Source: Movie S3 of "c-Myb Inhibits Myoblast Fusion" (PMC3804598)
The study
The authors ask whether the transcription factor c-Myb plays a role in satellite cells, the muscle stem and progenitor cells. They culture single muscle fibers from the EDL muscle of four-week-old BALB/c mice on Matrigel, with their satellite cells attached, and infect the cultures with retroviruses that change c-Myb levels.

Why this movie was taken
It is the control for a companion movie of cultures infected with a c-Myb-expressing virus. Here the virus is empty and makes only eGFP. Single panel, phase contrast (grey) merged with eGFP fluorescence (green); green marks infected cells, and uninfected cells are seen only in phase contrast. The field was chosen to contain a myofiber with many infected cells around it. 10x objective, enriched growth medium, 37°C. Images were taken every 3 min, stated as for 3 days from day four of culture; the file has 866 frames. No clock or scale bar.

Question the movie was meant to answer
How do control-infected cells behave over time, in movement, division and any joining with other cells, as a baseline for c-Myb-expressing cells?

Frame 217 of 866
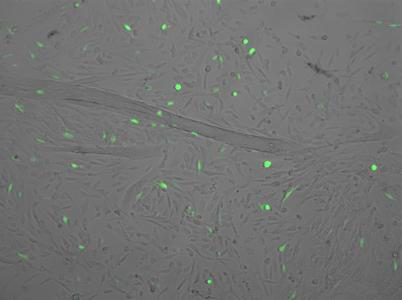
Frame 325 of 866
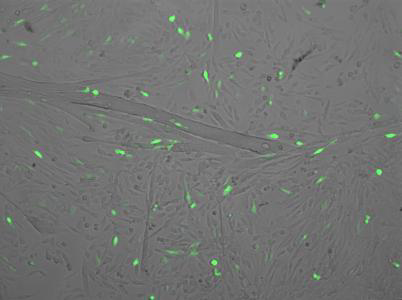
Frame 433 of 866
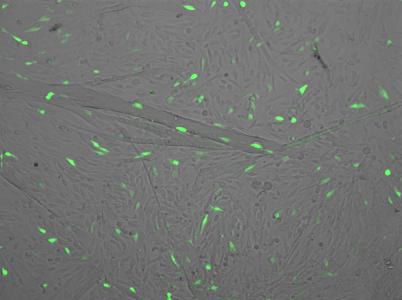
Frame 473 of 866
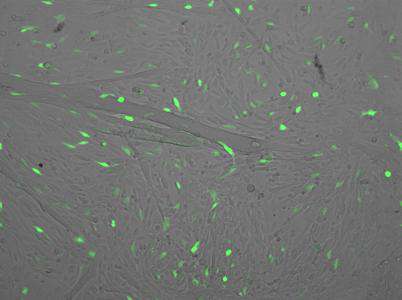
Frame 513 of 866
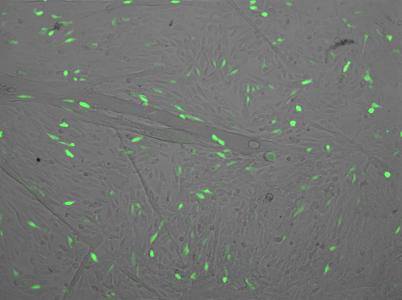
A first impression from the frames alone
A clear vacuole grows to the fiber's width, becomes lobed, then empties within a few images. Seen: small clear vesicles become one large unlabelled vacuole by about 513-697. It lobes from about 723, puts out a narrow tail around 815-821 and flattens to a remnant by about 833, while a small vesicle beside it persists and later becomes lobed. Established: injured or osmotically stressed fibers can vacuolate. Inference: slow growth needs a sustained inflow of fluid, and rapid emptying suggests the vacuole ruptured or opened to the medium. Simple necrosis need not inflate and then drain a compartment in this way, so a swollen membrane system or sealed wound compartment is possible.

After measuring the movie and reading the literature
Slow-growing vacuole in a muscle fiber suddenly drains
At the end of one old cultured muscle fiber a clear pocket slowly swelled to about the fiber's width, became indented, and then emptied within about ten images while a narrow tail appeared beyond it, an event seen once and of unproven cause.

The tests that would decide the mechanism (tracer, membrane dye, z-stack) cannot be run here, and the emptying was seen once: one vacuole, one fiber, one of three movies.

What is seen is solid. The movie shows a cultured mouse muscle fiber with its satellite cells. Small clear vesicles lie between its edges by about frames 201-231. One enlarges smoothly, from a 13 px lumen at 217-240 to 204 px at 690-704 and about 240 px by 780-812, close to the fiber's width. Notches begin at about 689-701, earlier than the first reader said, and three lobes are clear by 785-803.

The end is quick. At 815 there is no tail; at 817-819 a thin bright tail joins the outer side; by 821-823 it is separate, and by 835 a creased remnant is left. Along the tail's axis brightness climbs from 3.8 (SD 0.41) to 7.6 and is back by 833; only 0.8% of 477 control strips change as much. Focus and drift are excluded by checks that detect a 0.5-px blur or an imposed shift. Against a simple reading, the lumen was already slightly smaller one image before the tail, and the rim counts are noisy. The drain takes about ten images, probably about an hour, judging from the 50 h axis of Fig 2 and the 1000 frames of S2; 30-100 min is possible.

What is inferred: that fluid opened, or was squeezed, out of the vacuole into a confined space beyond the fiber. Transfer within the same sleeve is not excluded. Crawling cells may have triggered it, but none is resolved in the notches. The reader's "swollen membrane system or sealed wound compartment" is untested, and merging of vesicles, seen in S2, could replace "sustained inflow".

Vacuolation itself repeats: S2's fiber holds many vacuoles that merge, lobe and vanish. There the losses look gradual; one end vacuole narrows to a pale axial rod, slowly and without an attached tail. Brief tails could have been missed between sampled images. S1 shows only a knot of small bodies.

The paper never mentions vacuoles, only contraction and collapse, and its relevant figures do not show them. Vacuoles in stressed muscle fibers are known, as is emptying of giant vacuoles in other cells. What is left as new is one time course. It is most likely ordinary fiber decline in culture, well resolved, of modest interest.

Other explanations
1. Squeezing or indentation by crawling cells as the trigger (about 40%; compatible with the above). For: notches deepen for about 60 images beforehand; in S2 an eGFP cell lies against or over one vacuole as its outline changes, 735-755 (1 case). Against: no cell is resolved in the S3 notches.
2. Pocket outside the fiber, under the cell sheet or against Matrigel (about 25%). For: fiber outline poor after about 650. Against: begins between clear fiber edges at 217-301.
3. Shift into another compartment of the same fiber or sleeve without opening (about 20%). For: narrow axial tail; the S2 rod. Nothing excludes it.
4. Focus change, bubble or swollen cell on top (about 5%). Against: sharpness and shift controls, neighbour vesicle stays sharp.
5. Effect of virus or eGFP (about 5%). Against: vacuole unlabelled by eye. S2's fiber was already vacuolated at its first frame, but that culture was infected too, so this does not exclude it; no dense uninfected movie exists.

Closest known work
Nearest opened: PMC5316829: eccentric exercise gives persistent vacuoles in human muscle fibers, formed from longitudinal tubules of the T-system. Same: fluid compartments in stressed fibers. Differs: no fiber-wide vacuole or emptying event in the passages read.
PMC6023832 (opened): giant endocytic vacuoles of pancreatic acinar cells rupture or fuse with the plasma membrane. Same: live emptying of a vacuole. Differs: cell type, micrometre size, tracer-proven.
PMC12581944 (opened): FDB fibers over 7 days of culture lose viability and their ends spread, worse in high serum. No vacuole passage found.
PMC3157006 (opened): myofiber time-lapse; no match for vacuole or degeneration.
Recalled only: vacuoles near sarcolemmal breaks as T-tubule dilatation; not found.
Left as new: only the time course of one fiber-end vacuole that grows to fiber width and empties with a tail.

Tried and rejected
Focus, drift and brightness artefact: rejected with positive controls. Global jump at 725: not at the drain. Fast drain in S2: looked at drops in local contrast (noisy, falls gradually 0.197 to about 0.12) and by eye at 485-557, 561-669, 675-729, 735-795, 797-855, 871-921 and 925-999, at steps of 1-7 images, with wider gaps in places: gradual change and one slow axial rod, no attached tail. A brief tail, joined for only about 2 images in S3, could be missed at these steps. S1: none in sampled frames. Volume balance of vacuole and tail: not attempted, depth unknown.

